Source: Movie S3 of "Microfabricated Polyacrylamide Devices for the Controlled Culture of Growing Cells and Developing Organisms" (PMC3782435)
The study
The authors mold polyacrylamide gels into micron-scale structures and use them as permeable, transparent devices for live microscopy of bacteria, yeast and nematode larvae.

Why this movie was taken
It belongs to the tests of the devices with the fission yeast Schizosaccharomyces pombe. The cells (3-4 µm in diameter) sit in a microchamber 3 µm deep, molded in the gel and closed by a glass coverslip through which they are imaged. The strain for growth experiments is the wild type PT286 (h- ade6-M216 leu1-32 ura4-D18). The medium is YE5S, at 37°C, with a 20X objective. The images are phase contrast, in a single panel; there is no fluorescent marker and no drug is described for this experiment. The printed clock (hh:mm) runs from 00:00 to 10:00 over 76 frames, so about 8 min per frame if evenly spaced. Scale bar 20 µm.

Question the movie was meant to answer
What do the yeast cells do over time in the microchamber, and how is the colony positioned relative to the chamber walls?

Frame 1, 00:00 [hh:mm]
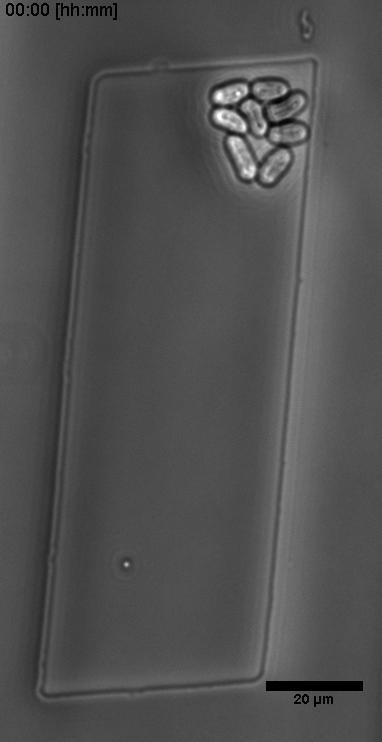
These are fission yeast, walled rods that grow only at their tips and keep a nearly constant width. After division a cell first extends from its old end, later from both, then at about 14 µm in rich medium enters mitosis and builds a septum across its middle, splitting into two similar daughters. The strain cannot make its own adenine, leucine or uracil, but YE5S supplies them, and nutrients should reach the cells by diffusing through the permeable gel. At 37°C, near the upper end of its comfortable range, wild type typically doubles in roughly two to two and a half hours, so ten hours could allow about four generations. Because the chamber is no deeper than a cell is wide, cells should be held flat, and growth must spread sideways. The experiment asks whether they proliferate normally here, and where a non-motile colony goes when its own growth pushes it against walls.

At the start, eight cells lie in one loose cluster in a corner, some nearly touching the side wall, with small gaps between them and most of the chamber empty. They are short, about 7–10 µm, and none shows a clear septum, so most are probably early in the cycle, or small after nutrient-limited preculture. One frame cannot show whether they are growing yet.

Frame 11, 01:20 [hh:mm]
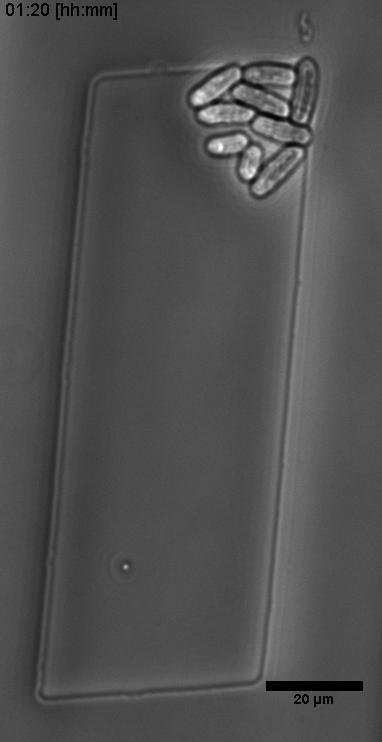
The cells are growing, and the first has divided, so nutrients and oxygen are evidently reaching them. All have lengthened at constant width, many from about 8–10 to 11–14 µm, consistent with a cycle of a little over two hours at 37°C and little lag.

The longest founder was the furthest along: it reached roughly 13 µm, showed a septum across its middle at 01:04, and by 01:20 was two daughters, bringing the colony to nine cells. Glucanases probably digested the primary septum, as in other fission yeast work, letting turgor round the new ends and snap the cells apart. The daughters now lie at a sharp angle, one swung toward open space.

Elongation also fills the corner. One cell pivoted between 00:40 and 00:56 to lie flat along the side wall, and others now touch the walls, while the opposite flank advances into free space. The rods probably push one another, with the walls blocking one direction; nothing suggests active migration.

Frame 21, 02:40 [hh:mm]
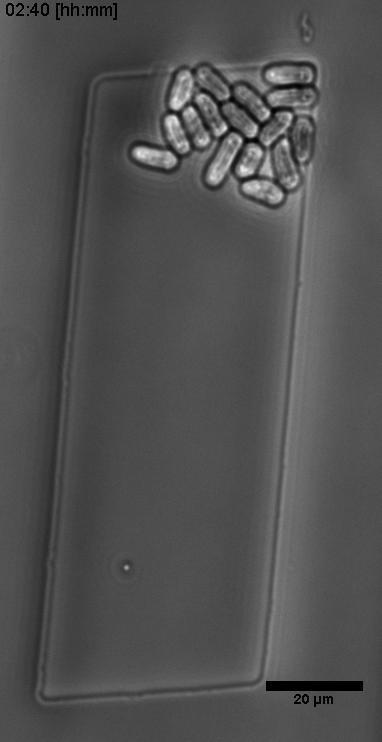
The colony has completed its first full round of division: all seven remaining founders split, raising the count from nine to 16. They reached roughly 13–14 µm and built medial septa, visible from about 01:36 in the cell along the side wall. The count was 12 by 02:00, 14 by 02:16 and 16 by 02:40. This spread of about an hour and a half suggests cells partly aligned in the cycle, probably by preculture.

Separation also rearranges the colony in sudden steps. The wall-aligned cell's daughters turned until both lay across the wall, and other sisters folded side by side, probably pivoting on a last strip of shared wall as turgor rounded their new ends. At the free flank, a septated cell at 02:16 had split by 02:24, swinging one daughter into open space. The walls still hold the other sides, so expansion is one-sided.

The first-born sisters differ: one has reached about 12 µm, while the other, wedged among neighbours, has lengthened little. Crowding or delayed growth could explain this.

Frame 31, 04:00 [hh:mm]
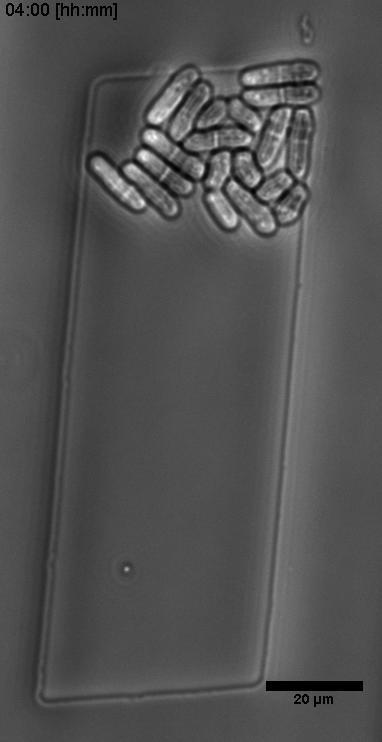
The colony has entered its second round of division: three cells have split, taking the count from 16 to 19, and at least six more now carry medial septa. The rest of the cycle was spent mostly elongating, many cells reaching 13–15 µm. The larger first-born sister shows a septum at 03:44 and is two cells by 04:00, about 2 h 40 min after its birth, so growth continues at a normal pace and the cells remain partly aligned in the cycle.

Its sister is still only about 7–8 µm long. Equally crowded neighbours elongated and divided, which weakens crowding as the sole cause; a cell-specific delay is plausible.

At the free flank, the outermost cell swung between 02:56 and 03:04 to lie parallel to its neighbours, probably through a residual link to its sister or cell-to-cell adhesion. This stack then lengthened, and its outermost tip has reached the opposite side wall. The colony now spans the chamber, so further growth should be channelled along its length.

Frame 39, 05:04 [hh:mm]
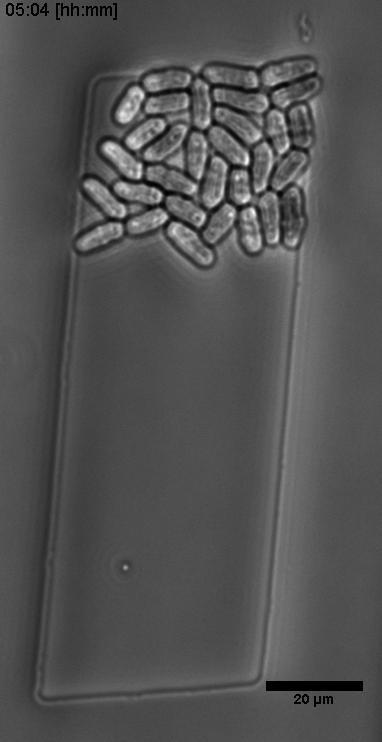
The colony has completed its second round of division in a burst. It went from 19 cells to about 28 by 04:24 and 31 by 04:40, then added none and began lengthening again. Fifteen of the 16 cells present at 02:40 have now split, all within less than an hour, a tighter spread than in the first round. Size control, which makes cells born larger divide sooner, could be narrowing the variation.

The one undivided cell is the slow first-born sister, still only about 8 µm long and wedged in the interior, while every neighbour around it has divided; this favours a cell-specific delay over crowding. The longest cell at the free edge, about 12–13 µm, is a daughter of its larger sister, born by 04:00 and already well into its own growth phase.

Separation again reorients cells abruptly: the outermost stack broke into V-shaped pairs, with daughters resting against the far side wall. Division itself adds little volume, so this step mostly loosens and rearranges the packing. The colony has become a band across the chamber, its front only modestly farther along. Some growth has gone toward the still unfilled corner, so it is not yet channelled entirely lengthwise.

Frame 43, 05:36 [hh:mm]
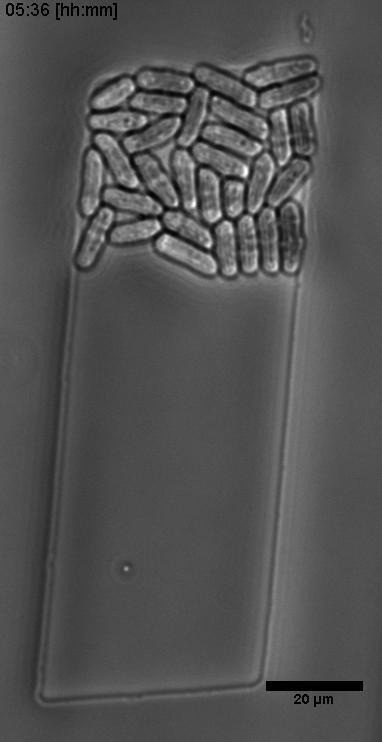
The colony is in a shared growth phase: it stays at 31 cells with no separations, while most rods lengthen by roughly 1–2 µm at constant width, many now reaching about 10–12 µm. This fits cells still partly in step, mostly about an hour past their last division.

Tip growth now packs and aligns the colony. Cells pushed into the unfilled corner and had largely closed it by 05:36. One cell turned to lie flat along the far wall between 05:04 and 05:20. At the front, a tilted cell pivoted upright by 05:20, forming a row of four rods parallel to the opposite wall. That row advanced about 4–5 µm. With the corner filled, expansion is turning lengthwise. The rods probably align because each tip meets a neighbour or wall and slides toward open space.

The front daughter of the larger first-born sister has reached about 13–14 µm, with no clear septum. The slow first-born sister, wedged end to end in the interior, has barely grown from about 8 µm, although the neighbours pressing on it lengthen normally; a cell-specific delay explains this better than compression.

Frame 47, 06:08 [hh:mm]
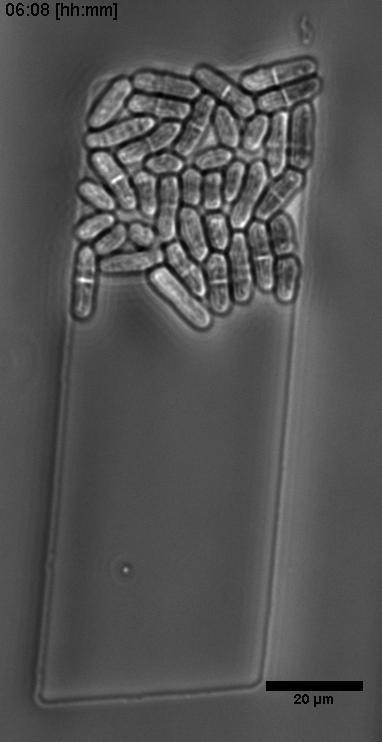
The colony has entered its third round of division, rising from 31 cells to about 38, with at least ten more carrying medial septa. Septa became clear by 05:52, and three parallel interior cells split together by 06:00; close relatives in step would explain this, though I cannot confirm their lineage. Because the second round's births fell at about 04:00–04:40, these cells cycled in roughly one and a half to two hours, so crowding is not slowing them overall.

Separation again releases packing abruptly. The interior daughters rotated apart and opened gaps, neighbours turned, and the front's wall-side cell swung flat along the wall by 06:00. The front moved about 6–10 µm, more than elongation alone suggests; daughters probably pushed outward as they unfolded.

The front rod, born by 04:00 from the larger first-born sister, has reached about 15–16 µm without a septum. It grows but has passed the usual division length, so its mitotic entry may be delayed. The slow first-born sister remains nearly unchanged, now more than four and a half hours old, beside dividing neighbours, favouring a cell-specific arrest or delay.

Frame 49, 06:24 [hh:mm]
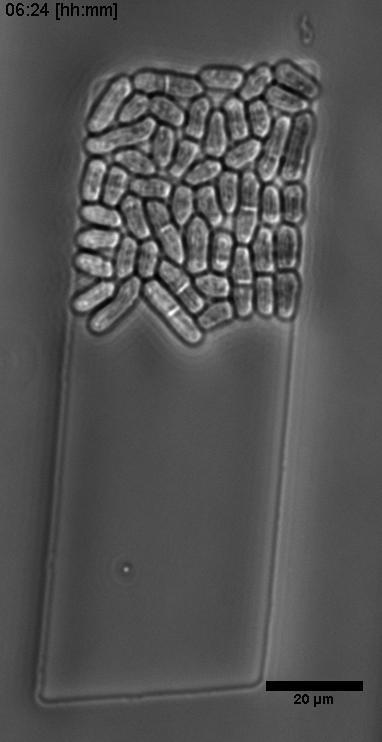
The third round of division is at its peak: the colony has gone from about 38 cells to roughly 43 by 06:16 and 49 by 06:24. Some 18 of the 31 cells present at 05:36 have now split, and six or so more carry septa, so the cells remain partly in step.

The long front rod has at last built a medial septum, at about 16 µm and nearly two and a half hours after its birth, so it enters division later and longer than most relatives of its generation. Its medial placement suggests that the division machinery is intact and only the timing differs, though why is unknown. The slow first-born sister, about 8–9 µm, still barely grows.

Fresh daughters often fold side by side, including a pair at the far wall that rotated to lie parallel to it. At the opposite wall, the wall-aligned cell split, its daughters turned across the wall, and an undivided neighbour swung outward into open space. The front advanced only about 3 µm, so much of this step closed gaps and repacked cells rather than extending the colony.

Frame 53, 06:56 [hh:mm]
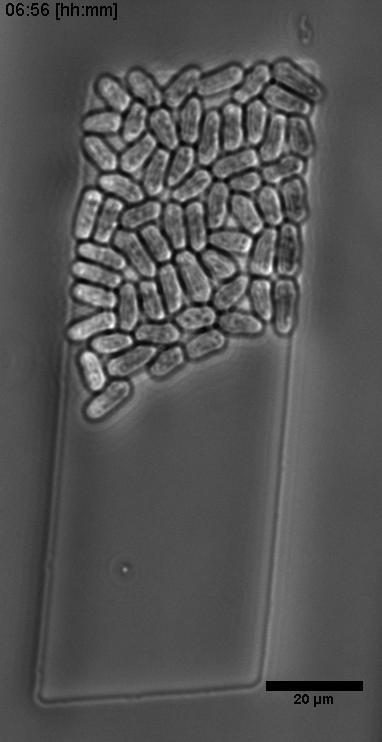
The third round of division is nearly finished: the colony has risen from about 49 to 60 cells, two short of the 62 expected if all 31 cells from 05:36 had split. No clear septum remains. Late dividers include cells against the walls and in a filled corner, all of which septated and split by 06:56, so contact with the gel does not block division. The two missing divisions fit two adjacent interior cells: the slow first-born sister, still 8–9 µm, and a broad rod held at about 12 µm since 05:36, which is a daughter of the larger sister. The delay therefore runs in one lineage.

The front rod, sister of that broad cell, swung while septated through nearly a right angle by 06:32 to lie beside a front neighbour, probably pushed by cells separating behind it. It split by 06:40, about 2 h 40 min after birth, into two similar daughters, and the neighbour split by 06:48. As these daughters unfolded, the front advanced about 16 µm near one wall but only 2–3 µm at the other. This points to local pushing into free space: where the last cells separate shapes the edge.

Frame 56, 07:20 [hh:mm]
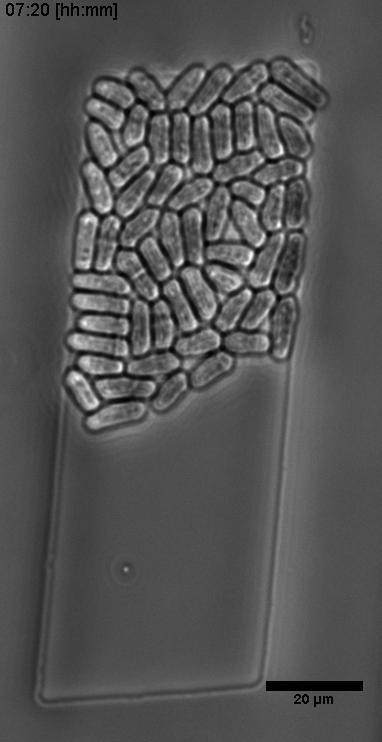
The colony has returned to a shared growth phase: it stays at about 60 cells with no separations visible, while most rods lengthen by roughly 1–2 µm at constant width. This repeats the pause after the second round, so the cells are still partly in step after about three generations.

The slow first-born sister and the broad rod beside it, the two cells that missed the third round, still show no septum and barely lengthen. One other interior rod shows a bright medial septum at 07:20. It was probably born at about 06:08, so it is an early entrant to the fourth round rather than a late divider of the third.

Elongation is ordering the packing. Along one side wall, tilted daughters straightened into a stack of parallel rods lying across the chamber, while farther back a cell swung flat along that wall between 07:12 and 07:20. The leading cell also turned across the chamber, so its edge gained only about 2 µm, against roughly 5 µm in the middle and at the opposite wall. The uneven front is therefore partly levelling, probably as growing cells push and slide toward free space.

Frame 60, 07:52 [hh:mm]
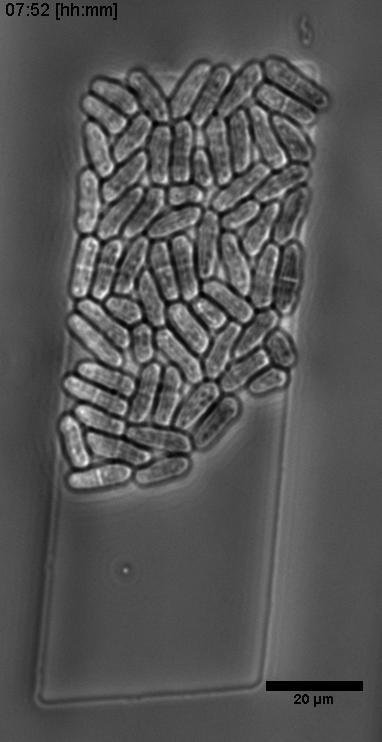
The colony is entering its fourth round of division while continuing to lengthen. Three splits take it from about 60 to 63 cells: the interior rod already septated at 07:20 by 07:36, then by 07:52 another interior rod and the front cell along one wall. Medial septa mark at least six more cells at 07:52, including the leading cell, two adjacent interior rods and cells at both walls. Third-round births fell at about 06:00–06:56, so many of these cells probably cycled in under two hours, and division remains partly synchronous.

Growth pressure also undoes the recent ordering. The stack lying across the chamber tilted toward the front and a gap opened within it, while an interior triangular gap closed as a neighbour pivoted at 07:44–07:52. The front advanced about 12 µm at the leading wall and 7 µm at the other, fastest in the last step, when cells separated and shifted; elongation drove steadier progress before. The slow first-born sister, still 8–9 µm, and the broad rod beside it barely grew while cells all round them lengthened.

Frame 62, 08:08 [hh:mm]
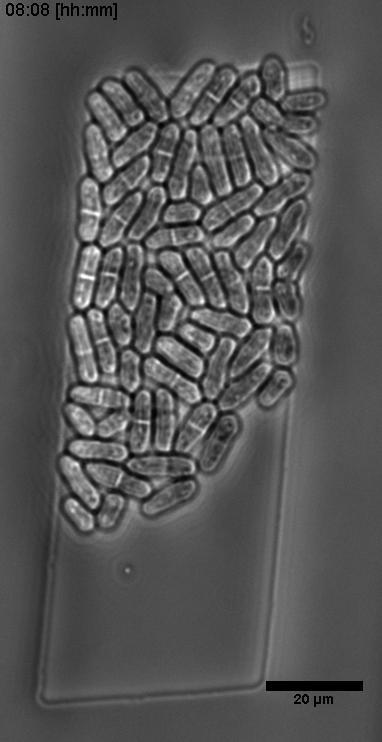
The fourth round of division is accelerating: six cells split between 08:00 and 08:08, taking the colony from about 63 to roughly 69, and at least 15 more carry medial septa. The leading cell, the strongly septated cell at the far wall and one interior rod had septa by 07:52 and separated by 08:08, while a rod at the near wall kept its septum intact throughout. Septum completion and wall digestion therefore take different times in different cells.

Separation again drives most of the rearrangement. Two adjacent corner cells split together, and their four daughters folded apart, reopening a gap in the corner. One daughter still reaches slightly past the wall's outline, so growth pressure may be indenting the soft gel or wedging cells beneath its edge. Two tilted, septated rods swung parallel to the near wall, probably pushed by dividing neighbours. The front advanced about 8–9 µm at this wall, partly before the leader split, but only about 3 µm opposite.

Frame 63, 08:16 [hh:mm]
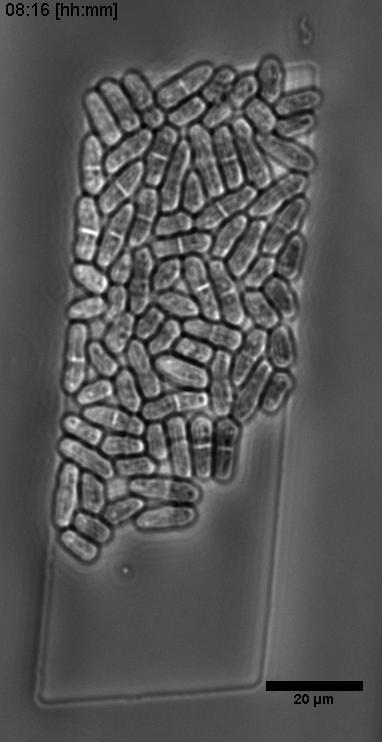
The fourth round of division is reaching a burst: about ten cells split in these eight minutes, taking the colony from roughly 69 to 79, and at least a dozen more carry medial septa. The near-wall rod that had held its bright septum separated at last, as did two septated neighbours. Other splits occurred at the end wall, beside the far wall, in the interior and near the front, so readiness to divide is shared across the colony rather than confined to its free edge.

The near-wall daughters folded to lie across the wall, opening small gaps, while septated cells behind and ahead of them slid forward about 3–4 µm. Near the front, two tilted rods straightened into a parallel row with their neighbours; the outer one now shows a clear septum. A front daughter swung flat along the near wall, and the edge there advanced about 6 µm, against only 1–2 µm opposite. Unfolding daughters are probably pushing the line of cells forward, and because many splits fell on the near side, the front has become more uneven.

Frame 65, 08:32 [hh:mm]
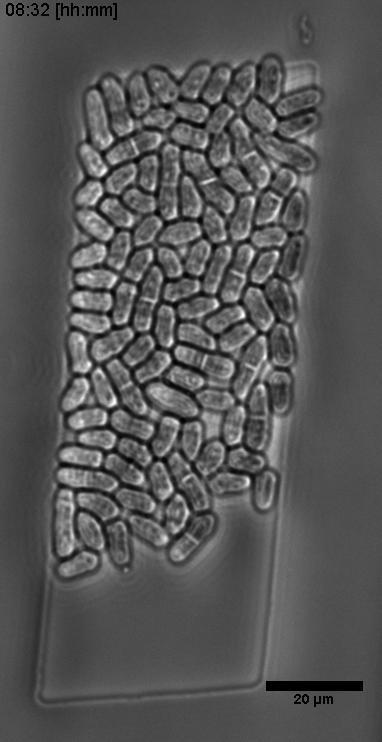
The fourth round of division is at its peak: roughly 20 cells split in 16 minutes, taking the colony from about 79 to 100, and at least ten rods still carry medial septa. The burst runs from the end wall to the front.

Separation now levels the front. The row of rods nearest the open far side slid forward about 2 µm by 08:24; its two outer, septated cells then split by 08:32. Their four daughters folded apart, and one reached the far wall, filling the recess there and moving the contact line about 20 µm. The opposite wall gained only 3–4 µm.

Along the near wall, two septated cells split in turn, and some daughters joined a stack lying across it. Several rods along the far wall barely moved while interior neighbours shifted, so they are probably pinned by friction or wedged at the gel edge. One broad interior rod of about 11–12 µm still lacks a septum, so synchrony remains partial.

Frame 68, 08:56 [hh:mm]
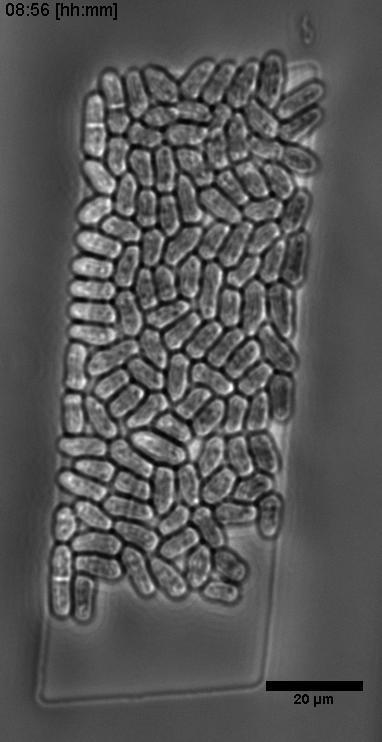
The fourth round of division is winding down: the colony has gone from about 100 to 115 cells, nearly all separating by 08:48, and only two or three clear septa remain. With about 60 cells present at 07:20, almost all have now split, doubling the colony in roughly two hours. Even with most of the chamber filled, division has not slowed, so the permeable gel is probably still supplying enough nutrients.

Most interior daughters folded side by side, forming small groups of parallel rods that then shifted little. Septated rods near the far wall and front split by 08:48, filling gaps and carrying the edge forward. Along the near wall, the front rod septated by 08:48, then slid about 7 µm in the last step, still joined, as the leader swung parallel beside it. A septated cell behind apparently split, and its unfolding daughters probably pushed them.

The broad interior rod turned but still shows no septum, favouring a cell-specific delay; its width could also reflect altered ploidy, which phase contrast cannot test.

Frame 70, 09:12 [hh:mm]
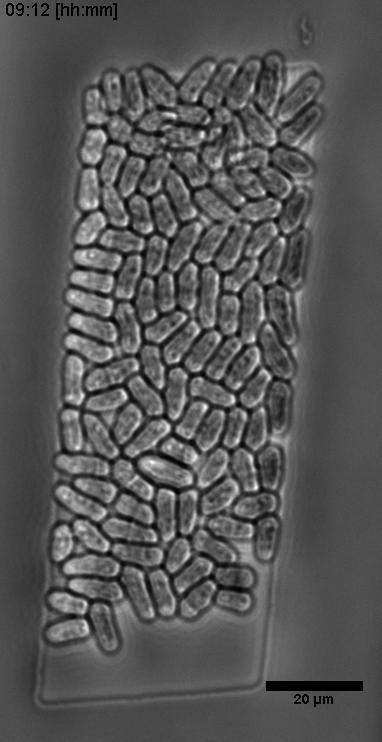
The fourth round of division is essentially over, and the crowded end of the chamber has begun to lose its single layer. Near the end wall, interior cells start overlapping by 09:04, and more cross outlines there by 09:12. Continued growth is probably wedging cells over one another as the gel yields, since moving the long column ahead of them meets resistance; tilting within the layer could contribute.

Three late septated cells split: the front near-wall rod and one corner cell by 09:04, then the other by 09:12, bringing the colony to about 118. An interior rod beside the broad cell now carries a septum but is still one joined cell. The front daughters folded across the near wall as the leader tilted ahead of them, advancing the edge there about 6 µm.

Elsewhere modest elongation drives a flow toward the opening: near-wall rods midway along slid about 2–3 µm and the still-unseptated broad rod about 5 µm. Displacement thus accumulates with distance from the closed end, as expected from growth throughout the colony. Cells high on the far wall barely moved, supporting local pinning.

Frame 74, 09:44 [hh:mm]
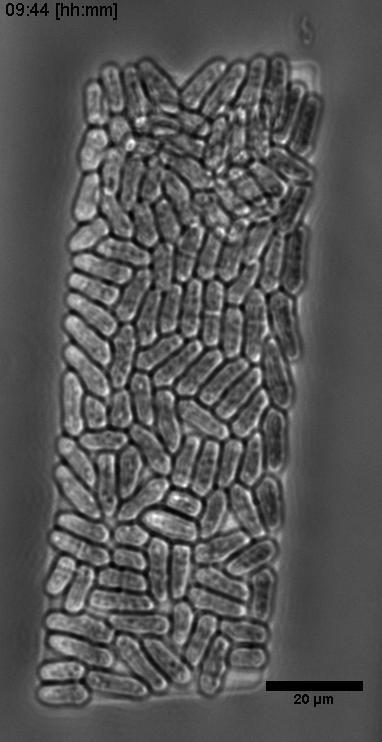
The colony has run out of free space: its growth phase has carried the front onto the last wall, leaving only small gaps there. The near-wall leader touched the end wall by 09:28 and pivoted flat against it by 09:36, while two cells slid in behind it. The front advanced about 10–13 µm, but rods midway moved only about 3 µm, again indicating that elongation adds up along the column.

Two late rods also split: the septated rod beside the broad one by 09:28, and one nearer the near wall by 09:36. New septa at 09:44 in a mid-chamber rod and a near-wall rod suggest a fifth round is beginning. The broad rod has none and has barely lengthened.

Overlap at the crowded end has spread toward the far wall. There, a corner cell slid abruptly beside its neighbour by 09:36, leaving the corner empty, so packed cells are probably rearranging out of plane or jamming rather than filling every gap.

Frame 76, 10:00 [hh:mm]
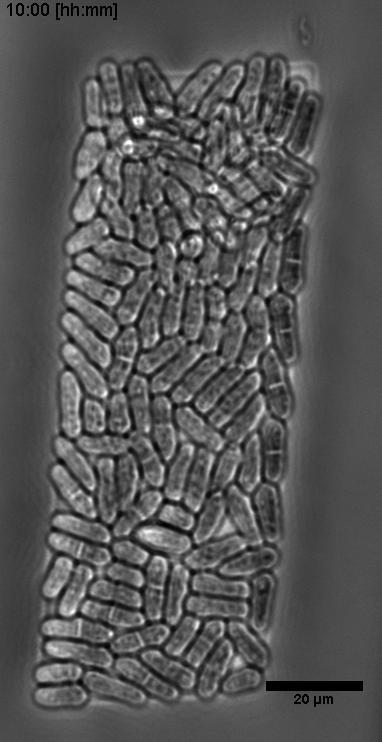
The colony is entering its fifth round of division in a full chamber. Medial septa mark at least 15 cells at 10:00, spread along both walls, through the middle and at the filled end. Four or more sit in a line down the far wall, so pinned cells still grow and septate. Fourth-round births fell mostly around 08:00–08:48, so confinement has not yet clearly slowed the cycle.

With little lateral space left, divisions now push cells out of plane. A rod bordering the overlapped zone was septated at 09:52; by 10:00 a round, bright-edged profile lies there, probably a daughter tipped on end, and overlap has spread toward mid-chamber. Two septated mid-chamber rods also split, their daughters staying nearly end to end.

At the filled end, cells squeezed into the last pocket, though the far corner at the crowded end stays empty. The broad rod remains unseptated six hours after its birth, and beside it the slow first-born sister is still 8–9 µm and undivided after 8 h 40 min, so both have effectively left the cycle. From eight founders, roughly four doublings have filled the chamber wall to wall, by growth and pushing rather than migration.

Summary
Fission yeast rods lengthen at their tips at constant width, build a medial septum and split into two daughters that often fold apart. From eight cells in one corner, the colony reached 16 by 02:40, 31 by 04:40, about 60 by 06:56 and about 115 by 08:56. Division came in bursts about two hours apart, separated by elongation, so the cells stayed partly in step; a fifth round was beginning at 10:00. Nutrients and oxygen probably reached them through the permeable gel.

Elongation pushed and aligned neighbours, while separation repacked them abruptly. The colony touched both side walls by 04:00 and had largely filled its starting end by 05:36. Growth then drove a front lengthwise, with displacement adding up away from the closed end. From 09:04, cells at the crowded end began to overlap, and by 09:44 the front had reached the last wall, leaving small gaps.

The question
The cells proliferate through about four doublings and fill the chamber by growth and pushing; nothing suggests migration. The colony starts in a corner (00:00), spans the width as a band against three walls (05:04), advances as an uneven front along both side walls (07:20, 08:32) and ends pressed against all four walls (10:00), with an empty corner at the crowded end. Wall contact does not block division.

The movie answers both parts clearly for this chamber, but only partly for the wall interface: it cannot show whether peripheral cells indent the gel or slip beneath its edge. Without an unconfined control, it also cannot show that growth is unaffected.

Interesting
Overlap arises far from the advancing front. It appeared at the crowded closed end from 09:04, and some peripheral cells extend slightly past the original wall outline. Compression may build there and make the gel yield. Overlap is fairly clear, its cause uncertain. Confocal stacks, gels of different stiffness and embedded beads could test this.

The cells that fail to divide are close kin. Both descend from the first founder to split. Its smaller daughter, born at 01:20, stayed 8–9 µm long and never divided in 8 h 40 min. A daughter of its larger sister, born at 04:00, halted at about 12 µm, became somewhat broader than most neighbours and was unseptated six hours later; that cell's own sister divided, though late and long, at about 16 µm. Neighbours kept dividing, so crowding is not the cause. The lineage can be followed almost frame by frame and is fairly certain. In other fission yeast work, swollen, failing siblings arise together from a common ancestor while nearby cells divide normally (PMC5478097); inherited damage or altered ploidy could explain this case, but phase contrast reports neither. Viability dyes, nuclear and septum markers and DNA measurement could distinguish them.

Division stayed partly synchronous for four rounds. Size control could limit drift, although shared ancestry or starting conditions could also explain it. The bursts are clear, the mechanism speculative. Relating birth length to cycle time, in wild type and size-control mutants, would test it.

